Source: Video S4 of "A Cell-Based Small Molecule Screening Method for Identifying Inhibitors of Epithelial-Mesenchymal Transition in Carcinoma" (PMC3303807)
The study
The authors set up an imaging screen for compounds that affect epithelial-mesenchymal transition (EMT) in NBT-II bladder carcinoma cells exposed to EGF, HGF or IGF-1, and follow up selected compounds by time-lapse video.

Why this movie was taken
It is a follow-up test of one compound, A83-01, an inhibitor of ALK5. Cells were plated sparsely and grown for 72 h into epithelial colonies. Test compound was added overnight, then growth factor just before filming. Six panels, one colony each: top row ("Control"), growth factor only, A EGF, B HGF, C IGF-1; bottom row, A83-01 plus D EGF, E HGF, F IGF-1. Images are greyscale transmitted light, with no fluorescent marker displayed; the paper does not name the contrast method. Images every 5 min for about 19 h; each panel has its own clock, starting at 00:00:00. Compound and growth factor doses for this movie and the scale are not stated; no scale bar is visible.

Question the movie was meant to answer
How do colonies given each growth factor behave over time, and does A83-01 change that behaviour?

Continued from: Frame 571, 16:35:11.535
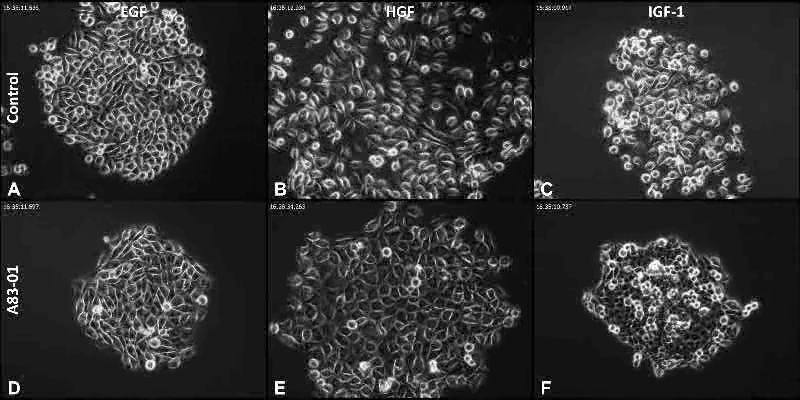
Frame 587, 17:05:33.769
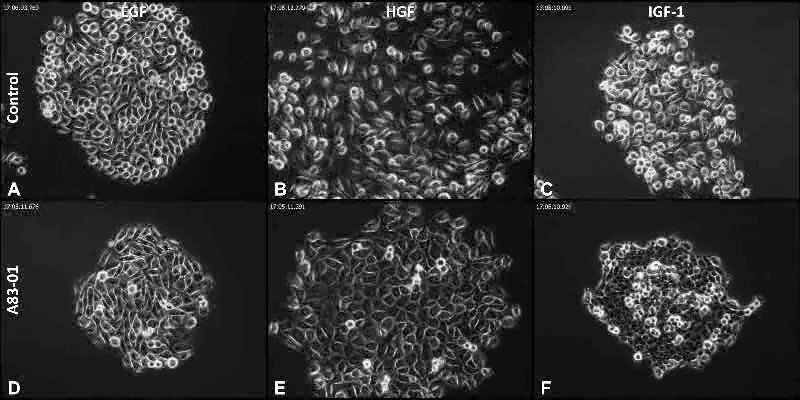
HGF control cells now lose contact across most of the colony, which supports the shift toward scattering. The lower streams break into short crescents and rounded cells from about 16:45. Cells spread into the upper-flank opening without rebuilding a sheet, and by 17:05 most upper cells sit apart or in small ranks, with only the lower flank densely packed. Motility probably continues while junctions fail to re-form.

EGF control cells reabsorb the two strays by about 16:55. Their rim becomes a smooth band of rounded cells around a cohesive interior, so that detachment was reversible. IGF-1 control cells stay loosely separated and collect into a trail at the lower corner, reaching the limit of view; escape is not shown.

With A83-01 plus HGF, two rounded interior cells become doublets by 16:50 in a continuous sheet, and with A83-01 plus EGF a marginal cell does so by 16:45, all probably dividing. With A83-01 plus IGF-1, core refractile cells thin out, and the two marginal cells remain in a short attached chain.

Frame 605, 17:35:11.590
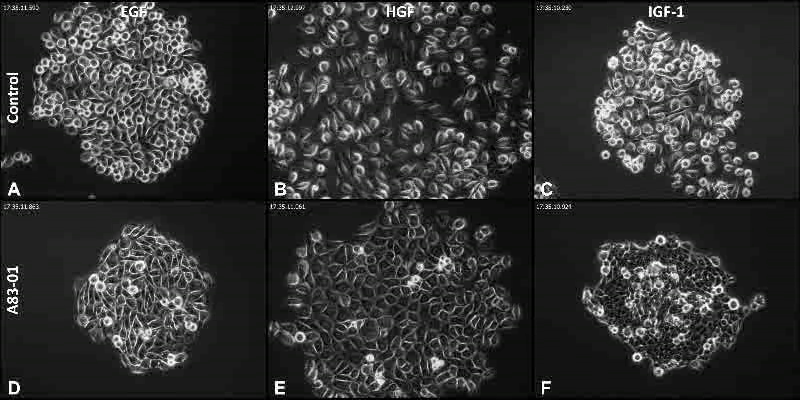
HGF control cells now approach scattering. Cells on the previously dense lower flank also begin to separate, and by 17:35 short, individually outlined cells are spread across most of the view with wide spaces, largest through the centre and one side; open ground makes up about a fifth of the central field, against about an eighth an hour before. No sheet re-forms, so junctions are probably not being rebuilt as cells move apart.

IGF-1 control cells split in behaviour: upper interior cells lengthen into streams beside a refractile cluster on one flank, which builds by 17:15, while lower cells spread into a loose field. A notch partly divides the two by 17:30, without clear escape. EGF control cells lose their smooth rim: a notch deepens beside one flank, rounded cells loosen around it and a refractile cluster forms opposite, but the interior stays joined.

With A83-01 plus HGF, a rounded interior cell becomes a doublet by 17:15 that is still refractile at 17:35, probably a division not yet finished respreading, in a continuous sheet. With A83-01 plus EGF, more cells round without dispersing. With A83-01 plus IGF-1, core refractile cells keep thinning out, and the marginal chain draws into a short attached clump.

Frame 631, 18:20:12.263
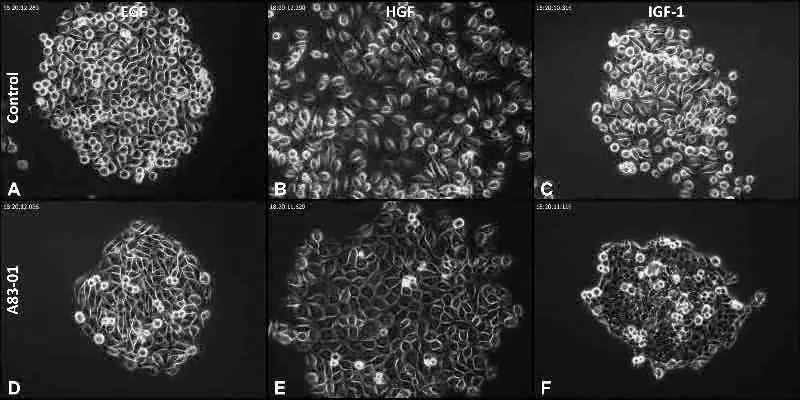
HGF control cells stay dispersed while continuing to move, which strengthens the scattering interpretation. Cells cross the central space by about 17:55, but other openings appear lower down, and at 18:20 short crescents, small ranks and rounded cells still lie apart. Incoming cells are not rebuilding a sheet, so motility probably persists with weak or short-lived junctions.

EGF control cells close their deep flank notch by 18:05 and restore a round outline. They also become shorter and more separately outlined, so the colony can regain its shape while contacts inside it probably loosen. IGF-1 control cells disperse the flank cluster and lose their streams by 18:15; the corner cells stay loosely linked to, or just apart from, the main mass.

With A83-01 plus HGF, an upper marginal cell rounds by 17:40 and becomes a doublet by 18:15, probably dividing beside a continuous sheet. A83-01 plus EGF stays elongated but cohesive. With A83-01 plus IGF-1, rounded cells, many paired, spread across the core, but the outline holds and the marginal clump stays attached.

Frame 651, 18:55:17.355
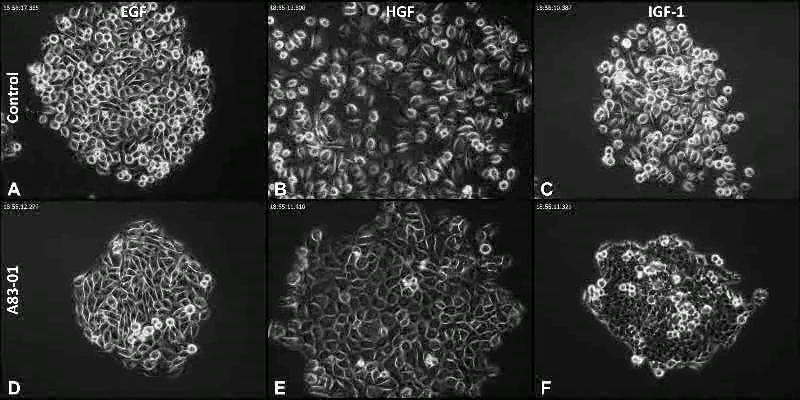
HGF control cells end the movie dispersed and still moving. The lower opening fills by about 18:45 while the upper space stays thin, yet incoming cells remain short and separate, so motility redistributes them without rebuilding a sheet. IGF-1 control cells stay loosely separated, with the corner trail neither regained nor escaping. EGF control interior cells lengthen again by 18:45, so the separate outlines seen earlier were at least partly reversible.

With A83-01 plus HGF, a rounded marginal cell becomes a doublet by 18:25; it and the earlier doublet flatten in by about 18:45, supporting division. With A83-01 plus EGF, refractile cells collect near the lower margin as the sheet above flattens. With A83-01 plus IGF-1, rounding concentrates across the core without the outline opening.

All three drug-treated colonies thus stay cohesive while mobile or probably dividing, and all have grown: to about 1.7 times their starting area with EGF, at least 2.6 times with HGF, where cells leave the view, and 1.45 times with IGF-1, against about 1.9 and 2.1 for the EGF and IGF-1 controls. With HGF, cell separation is restrained but spreading is not; with EGF and IGF-1, expansion is also smaller. With one colony each and no Smad readout, endogenous TGF-β signalling and off-target action remain alternatives.

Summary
NBT-II cells balance crawling and contractile forces against cell-cell junctions, and growth factors acting through receptor tyrosine kinases probably shift that balance; HGF is known to weaken cadherin-based adhesion while strengthening integrin-based pulling (PMC5379206). All six colonies begin cohesive. Over the first 9 h the controls loosen and exchange neighbours, but most gaps close again.

HGF control cells elongate and spread by 08:55, open a large cavity that peaks near 13:05-13:15 and mostly refills by 13:30, then come apart widely from about 16:35. Open ground in the central field rises from under a tenth to a fifth by 17:35, then eases to about 15% by 18:55, still as short, mostly separate cells. IGF-1 control cells alternate between streams and refractile clumps, repeatedly lose and regain marginal cells, and end loosely separated at 2.1 times their starting area. EGF control cells reach 1.9 times their starting area and loosen at the rim, but stay largely joined.

With A83-01, HGF-treated cells spread at least 2.6-fold as a continuous sheet. EGF-treated cells rearrange and grow to about 1.7 times, and IGF-1-treated cells keep a packed core and outline shape but still grow to about 1.45 times. Rounded cells that become doublets and flatten, from the second hour onward, suggest division continues with drug.

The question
The movie answers partly. Without drug, HGF gives near-complete scattering, IGF-1 gives unstable partial dispersal, and EGF gives expansion with rim loosening. Every A83-01 colony stays more cohesive than its control: compare 00:00, 13:05 and 18:55. The HGF pair is clearest for junctions, because the treated colony spreads greatly yet remains joined. The IGF-1 pair differs in both expansion and cohesion, although restraint is not evident in the first 5 h and its treated colony began more compact, which could itself reflect overnight drug. The EGF pair is weakest, since its control never scatters.

The companion movies help scale this. Colonies whose own receptor is inhibited grow to about 1.2 (EGF with gefitinib), 1.5 (HGF with a Met inhibitor) and 1.3 times (IGF-1 with an IGF-1R inhibitor), so A83-01 leaves Met-driven spreading intact, while its IGF-1 colony expands little more than one with IGF-1R blocked. The HGF control here is the same recording as in Video S1, and the IGF-1 control the same as in Video S3, so they are not independent repeats. Controls also vary: another IGF-1 control (Video S1) ends as a mostly continuous sheet. One colony per condition, unequal starts, no colony without growth factor and cells leaving view prevent firm conclusions. ALK5 involvement is not shown.

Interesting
1. With A83-01 plus HGF, cells spread without separating, and early on faster than the control relative to their start (1.4 against 1.2 times at 04:50). Met-driven spreading may be separable from junction loss, with ALK5 or a related target (A83-01 also inhibits ALK4 and ALK7, PMC4602195) needed mainly for the latter. Unpacking of a dense starting colony could exaggerate the early spread. Moderate confidence. Test with replicate colonies matched for starting density, E-cadherin imaging, phospho-Smad2, ALK5 knockdown and TGF-β-neutralising antibody.

2. IGF-1 control cells alternate between streaming and clumping, and often regain strays. Contractility and adhesion may fluctuate together, so scattering would require junction re-formation to fail. The reversals are clear; the mechanism is a guess. Test by tracking cells with live E-cadherin and myosin reporters, and by mild ROCK inhibition.

3. With A83-01 plus IGF-1, waves of rounded cells appear in the packed core, and several become doublets and flatten (07:35-08:30), while the outline grows by under half. Division may outpace spreading and keep the core crowded, but cell size was not resolved, and one compact bright body that stays in place throughout is probably a dead or lodged cell. Low to moderate confidence. Test with nuclear tracking, EdU, phospho-histone H3 and cleaved caspase-3.

